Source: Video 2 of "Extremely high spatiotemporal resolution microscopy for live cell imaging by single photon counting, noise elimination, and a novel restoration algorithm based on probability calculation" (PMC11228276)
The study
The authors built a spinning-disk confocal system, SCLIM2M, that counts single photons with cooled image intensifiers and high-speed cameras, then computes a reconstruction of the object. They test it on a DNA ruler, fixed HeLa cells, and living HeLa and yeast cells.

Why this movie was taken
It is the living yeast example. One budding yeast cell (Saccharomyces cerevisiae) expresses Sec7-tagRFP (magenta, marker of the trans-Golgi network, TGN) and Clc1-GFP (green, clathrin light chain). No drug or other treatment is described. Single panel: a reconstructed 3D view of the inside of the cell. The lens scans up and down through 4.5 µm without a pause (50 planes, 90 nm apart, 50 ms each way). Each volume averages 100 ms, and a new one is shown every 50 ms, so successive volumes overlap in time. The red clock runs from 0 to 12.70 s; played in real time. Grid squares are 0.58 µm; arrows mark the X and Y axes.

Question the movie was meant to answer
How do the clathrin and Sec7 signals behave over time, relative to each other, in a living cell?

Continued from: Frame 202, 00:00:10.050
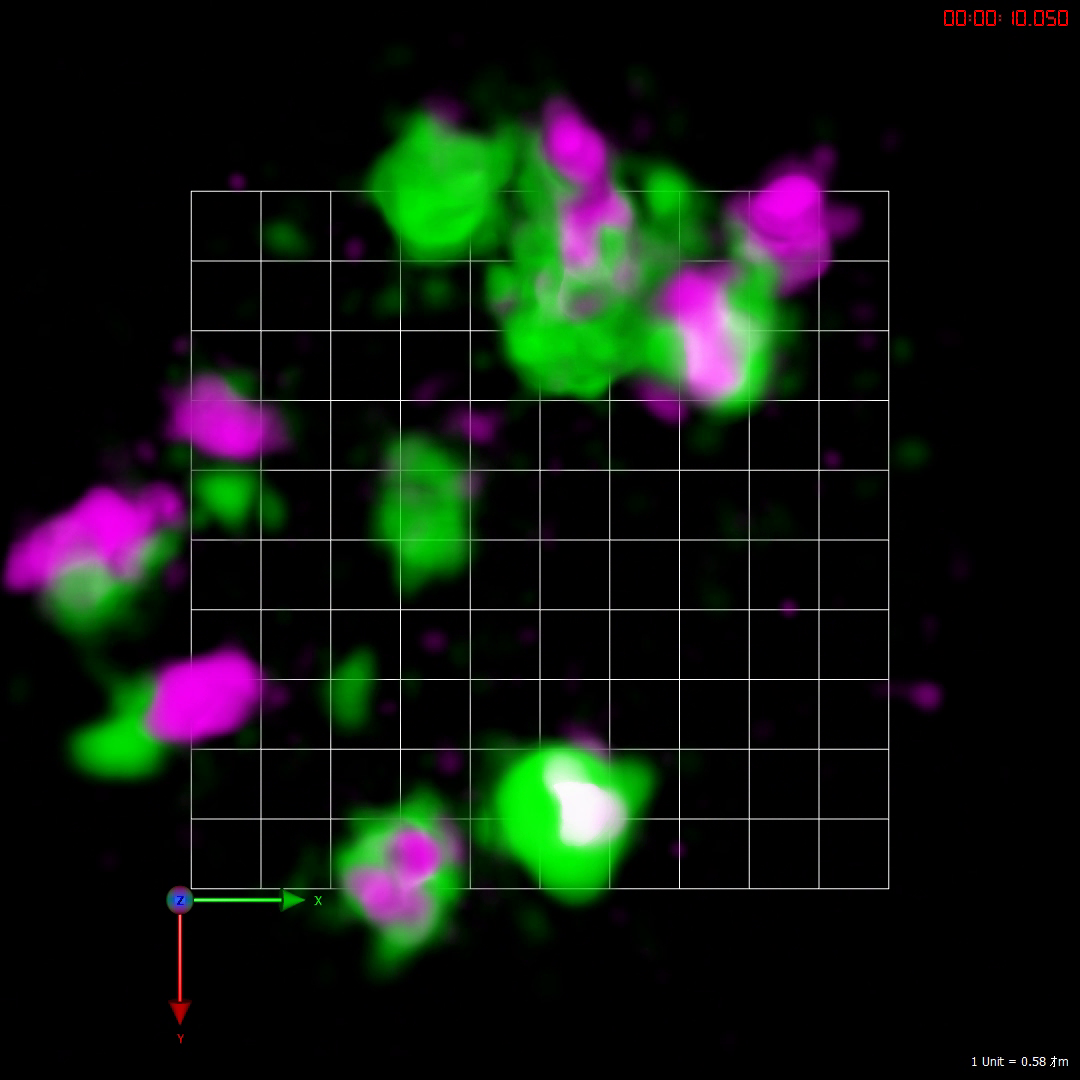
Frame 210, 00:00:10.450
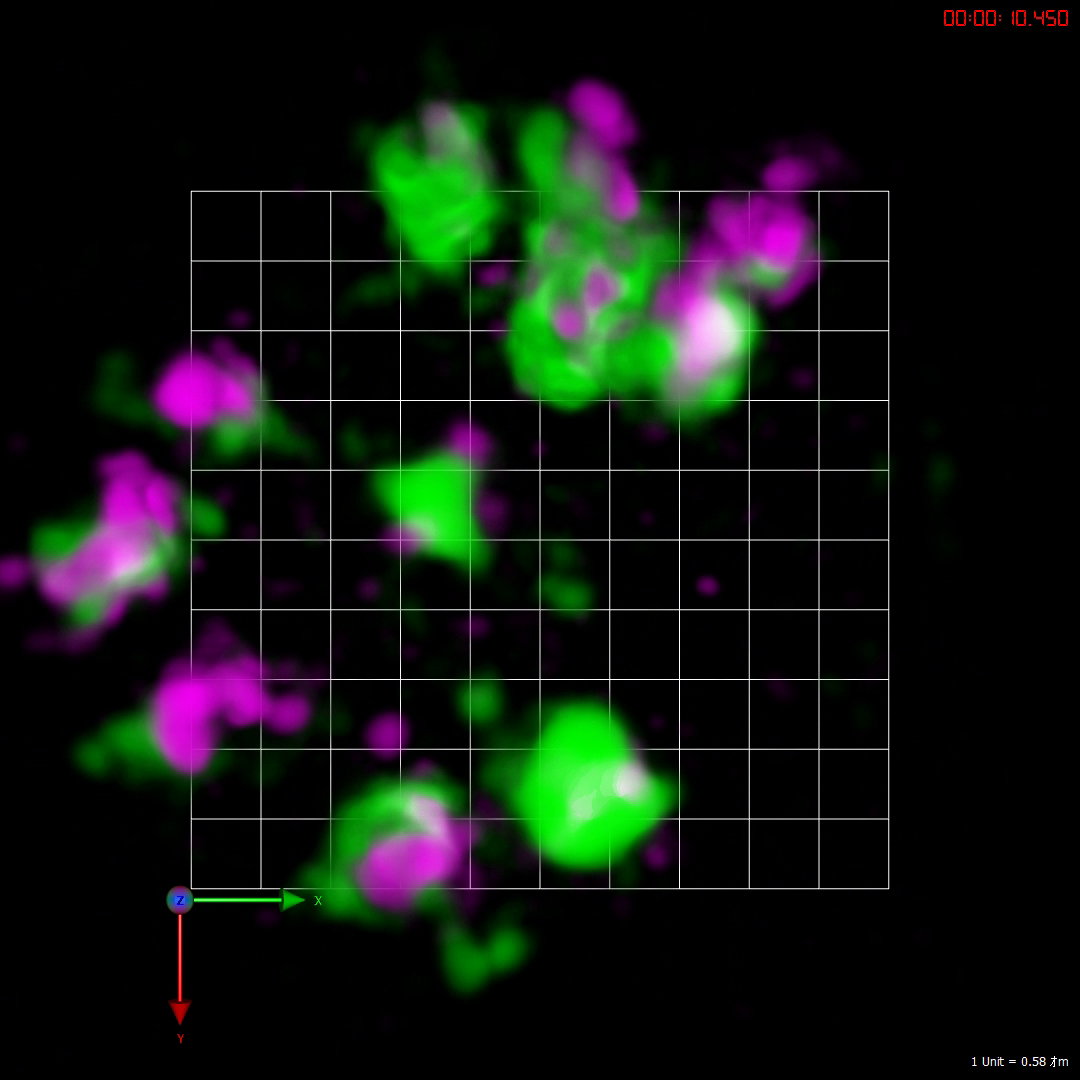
The clathrin-rich structure in the interior carries real Sec7, which strengthens its identity as a late TGN compartment. Sec7 appears on one side at 10.15 s, overlaps the clathrin by 10.25 s and lies toward another side at 10.30 s, leaving only small patches at the edge by 10.45 s. Turning or shifting in depth fits better than Sec7 release, which should take seconds.

The brighter wrapped cisterna pushes out a clathrin bulge by 10.25 s; a separate piece lies beside it at 10.40 s, and a spot sits about 1.1 µm from its centre at 10.45 s. The order suits carrier release, but the bulge cannot be traced into the spot. Its wrapped neighbour's Sec7 fades, then returns under a clathrin crescent, so that loss was not release.

The clathrin beside the isolated body thins and stands apart from 10.25 to 10.35 s, then abuts it again by 10.40 s, while its Sec7 stretches into a bent arm, perhaps a tubule. The inner-end body keeps both proteins, as expected during coat recruitment; the lower left-hand body does too, but it carried clathrin from the start.

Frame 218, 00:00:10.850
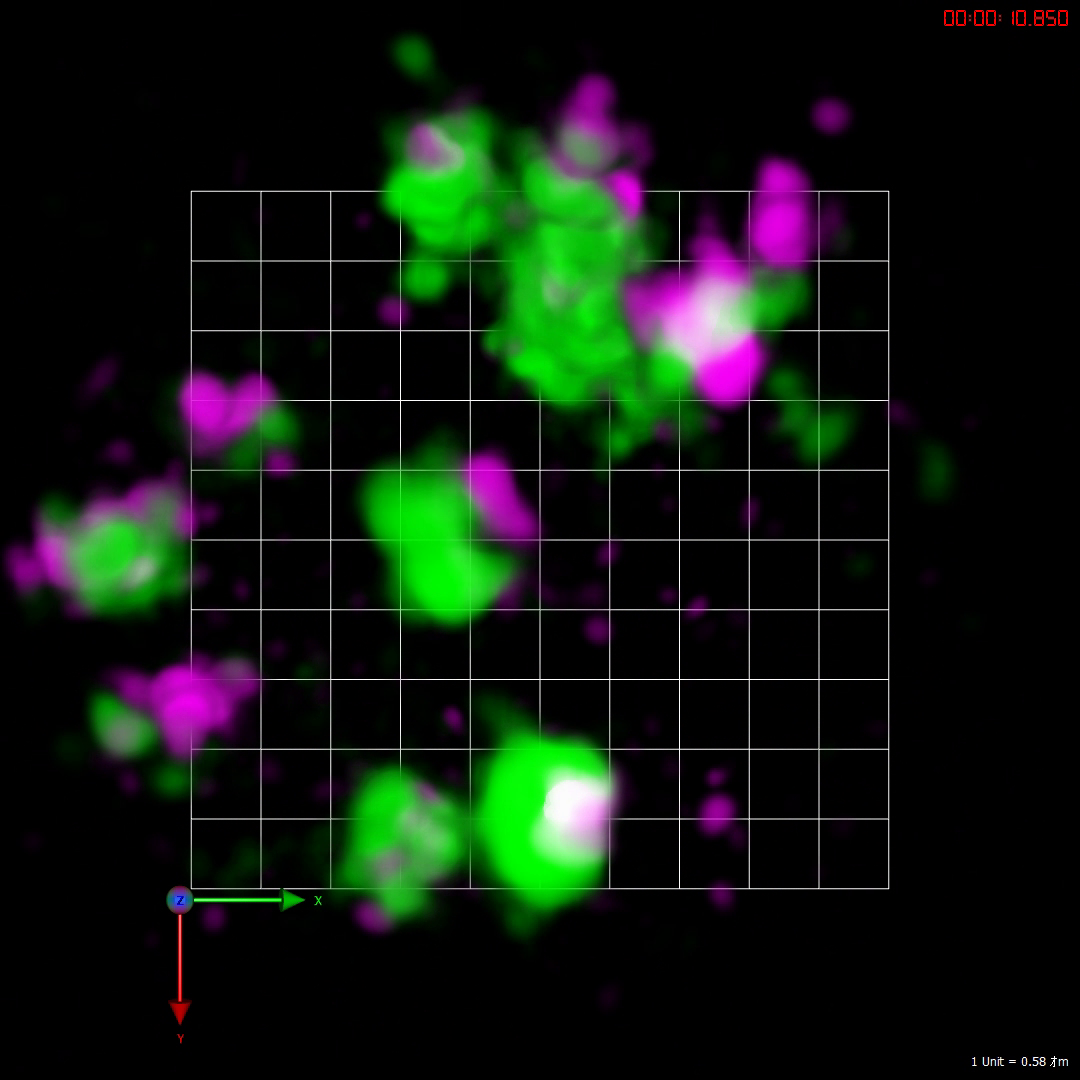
The clathrin-rich compartment in the interior regains a strong Sec7 domain, so its loss of Sec7 at 10.45 s was not release. Sec7 becomes prominent beside the clathrin by 10.55 s, sits inside a clathrin crescent at 10.65 s and remains on that flank at 10.85 s. One turning TGN compartment with separate membrane zones would explain this, though a neighbouring Sec7-bearing cisterna moving alongside remains possible.

Clathrin stays against the isolated Sec7-rich body through this interval and curves around its edge at 10.70 s, but hardly overlaps its Sec7, so a docked clathrin structure is as likely as early recruitment. Its Sec7 arm breaks into beads at 10.50 s, one piece standing apart, and only a faint remnant is left by 10.60 s; retraction, scission or noise could explain it.

The clathrin spot outside the brighter wrapped cisterna is gone by 10.50 s, replaced by a bulge on the facing side of the coat that then subsides. This order weakens the carrier-release reading and suits renewed contact. Sec7 there brightens, while its neighbour's dims only from 10.80 s, too briefly to indicate release. The lower left-hand body has kept its clathrin for nearly 2 s, with overlap at its early-movie level.

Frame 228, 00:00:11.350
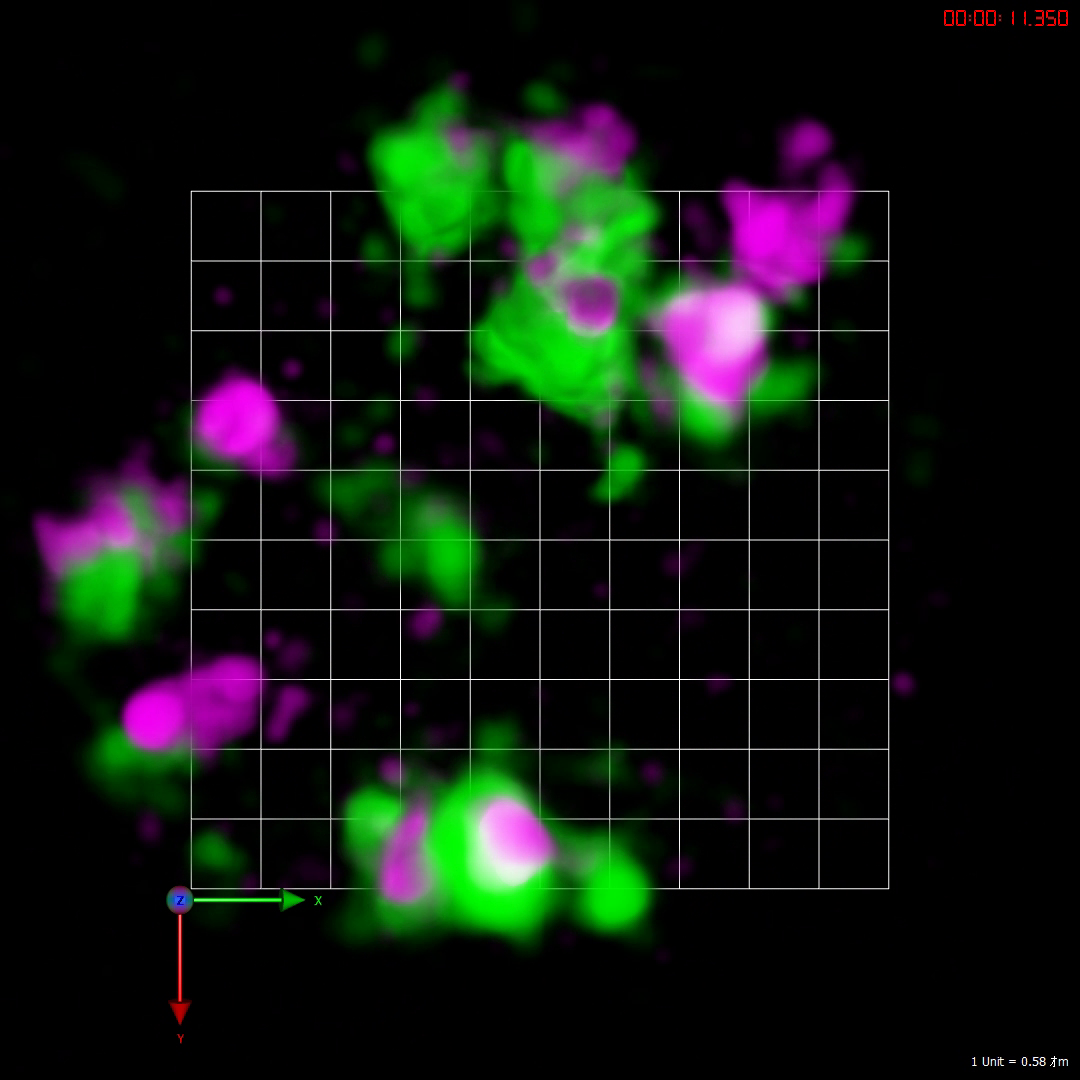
The interior TGN compartment keeps its Sec7 domain at one end of the clathrin, partly overlapping it, from 10.95 to 11.25 s. This favours one compartment with membrane zones over a passing Sec7-bearing neighbour. By 11.35 s its Sec7 is gone from view and its clathrin has dimmed sharply. Such a joint loss within 100 ms suits movement in depth or photon noise better than Sec7 release plus uncoating.

The brighter wrapped cisterna extends clathrin on one side at 11.10 s and on another at 11.25 s. A small clathrin patch on a thin bridge appears beyond the coat at 11.30 s, and by 11.35 s a bright clathrin body, still bridged by weak signal, lies about 1 µm from its centre on the side away from its neighbour. A forming bud or an arriving carrier could look like this. The neighbour's Sec7 returned by 10.95 s, so its dimming was not release; the two coats touch from about 11.05 s.

The large clathrin-rich region of the crowded group again shows Sec7 patches from 11.20 s, so it still carries Sec7 or overlaps a Sec7-bearing cisterna. The lower left-hand body retains clathrin, now for over 2.4 s, within the range it showed early on.

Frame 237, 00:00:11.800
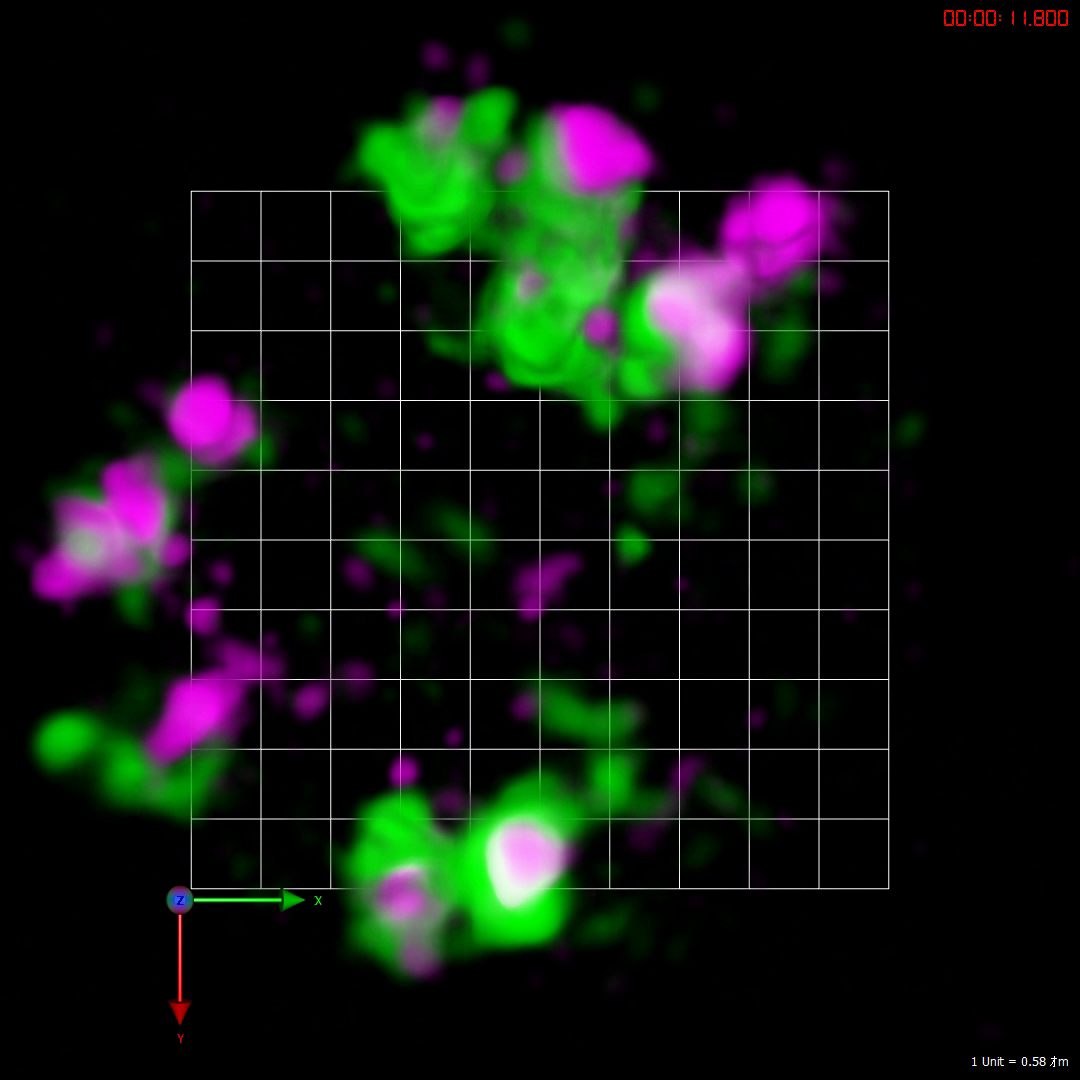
The clathrin body joined to the brighter wrapped cisterna goes through the steps expected of a carrier leaving, though it cannot be followed continuously. At 11.40 s two clathrin patches border the coat, at 11.45 s a patch is joined to it, at 11.50 s a strand reaches about 1.5 µm from the centre, and at 11.55 s a patch lies apart at about 1.2 µm. By 11.60 s only haze is left there, and a brighter piece lies about 2.5 µm away, too far to be traced to it in one step. In earlier work late TGN clathrin broke into tubules and dots that scattered [PMC6703704]; passing clathrin structures could look the same.

Clathrin stays beside the isolated Sec7-rich body for this whole interval. Two patches near it at 11.50 s give way to a broad clathrin crescent on its outer side by 11.65 s; Sec7, weak at 11.50 s, is strong again by 11.70 s. At 11.80 s a separate clathrin spot lies beyond the crescent. Recruitment may be starting, but the clathrin borders Sec7 rather than covering it.

On the left-hand pair, the lower body keeps clathrin, which moves between flanks as in a turning cisterna. The upper body gains clathrin at 11.50 s and has lost most by 11.80 s. The interior compartment stays dim, so it may be leaving the visible depth.

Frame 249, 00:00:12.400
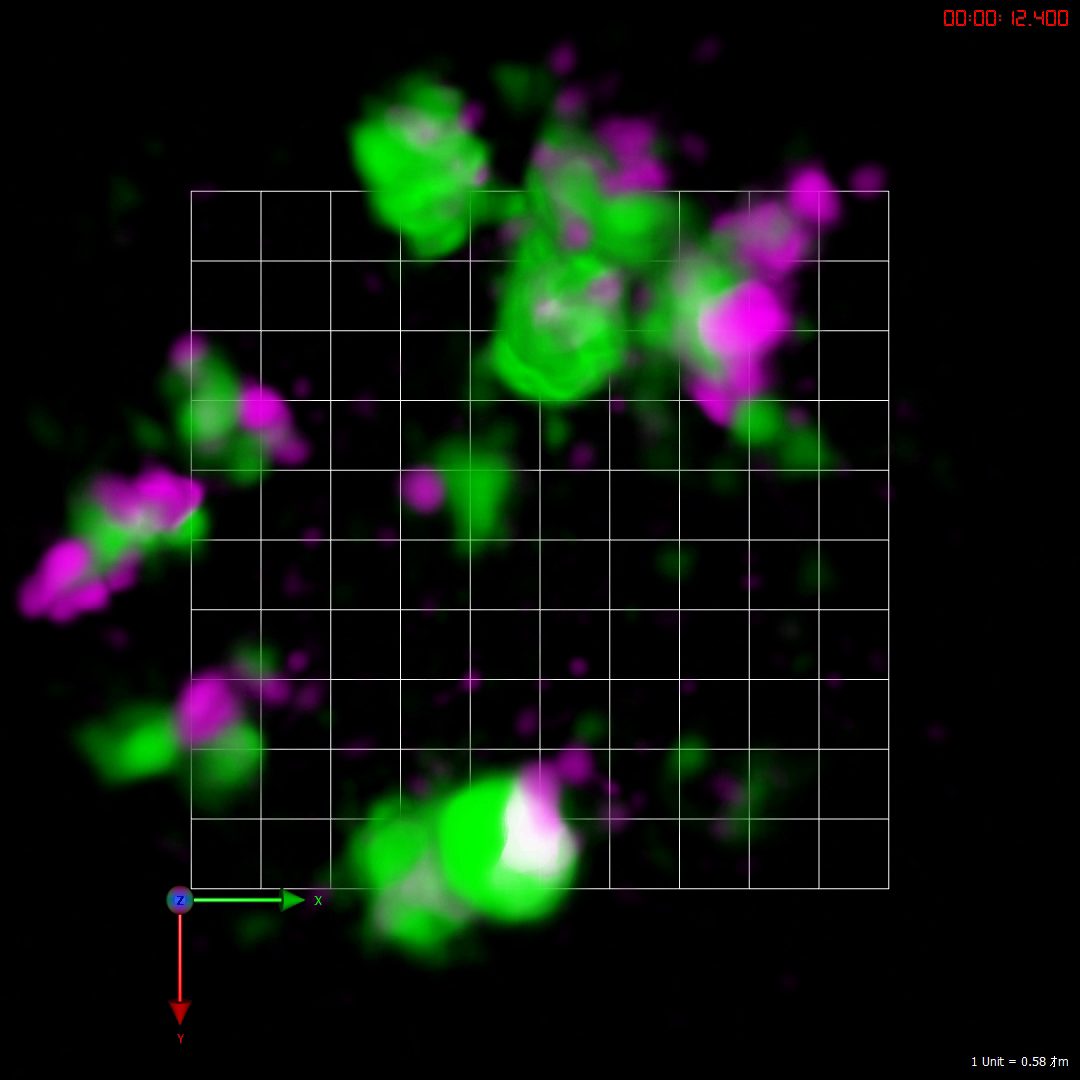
Clathrin-bearing TGN compartments keep both proteins while their arrangement keeps changing. On the inner-end body of the crowded group, clathrin lies on the inner flank at 11.80 s, forms a lobe below the Sec7 by 11.95–12.10 s, then returns to the inner flank by 12.30 s. This suits turning or an uneven coat. The lobe is gone at 12.20 s, and spots lie below the body by 12.40 s, but none can be traced to it. On the middle body of the crowded group, visible Sec7 is at its lowest so far, under half its 4–6 s area, with clathrin bordering it.

Clathrin reappears in the interior from 11.85–11.90 s and persists with changing strength, with a Sec7 spot beside it at 12.40 s. If this is the compartment that dimmed earlier, depth or noise explains that loss better than disassembly.

The lower left-hand body still holds clathrin, at a level it also had early in the movie. The upper body's overlap is stronger at 12.30–12.40 s, but still too recent to count. The isolated body's clathrin nearly vanishes at 12.20 s before returning, so recruitment there stays unproven.

The wrapped cisternae remain in contact, the brighter one's Sec7 ending up away from its neighbour.

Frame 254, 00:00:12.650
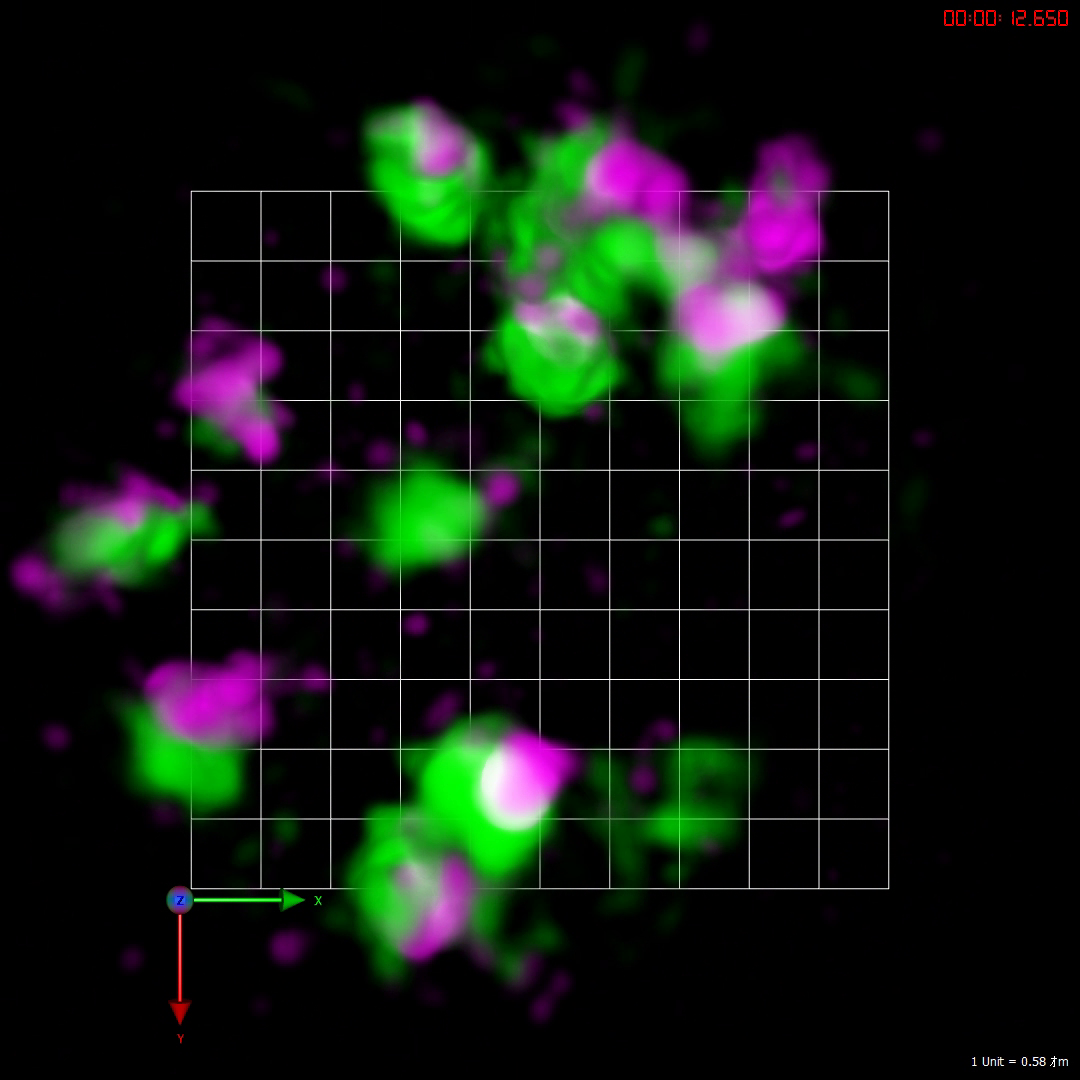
Clathrin beside the isolated Sec7-rich body gathers onto one side. Its two flanking patches become diffuse by 12.50 s, and from 12.55 s one compact clathrin region abuts the Sec7. Contact since about 11.5 s, with one near-loss, makes recruitment more plausible, but a docked clathrin structure would look the same.

The lower body of the left-hand pair retains clathrin, whereas its upper partner loses most of its clathrin by 12.65 s, another brief contact. On the inner-end body, clathrin returns beneath a strong Sec7 domain from 12.60 s, again suiting a turning or unevenly coated cisterna; at 12.60–12.65 s clathrin also bridges it to the mixed region, a contact too short to interpret.

The interior compartment regains compact, strong clathrin with little Sec7, favouring depth or noise over disassembly earlier. On the middle body of the crowded group, Sec7 brightens from 12.50 s, so some Sec7 remains, but it still covers only about half its 4–6 s area.

As the movie nears its end, sustained clathrin gain is clear only on the inner-end body. None shows a convincing, complete handover from Sec7 to clathrin, as expected if maturation takes tens of seconds.

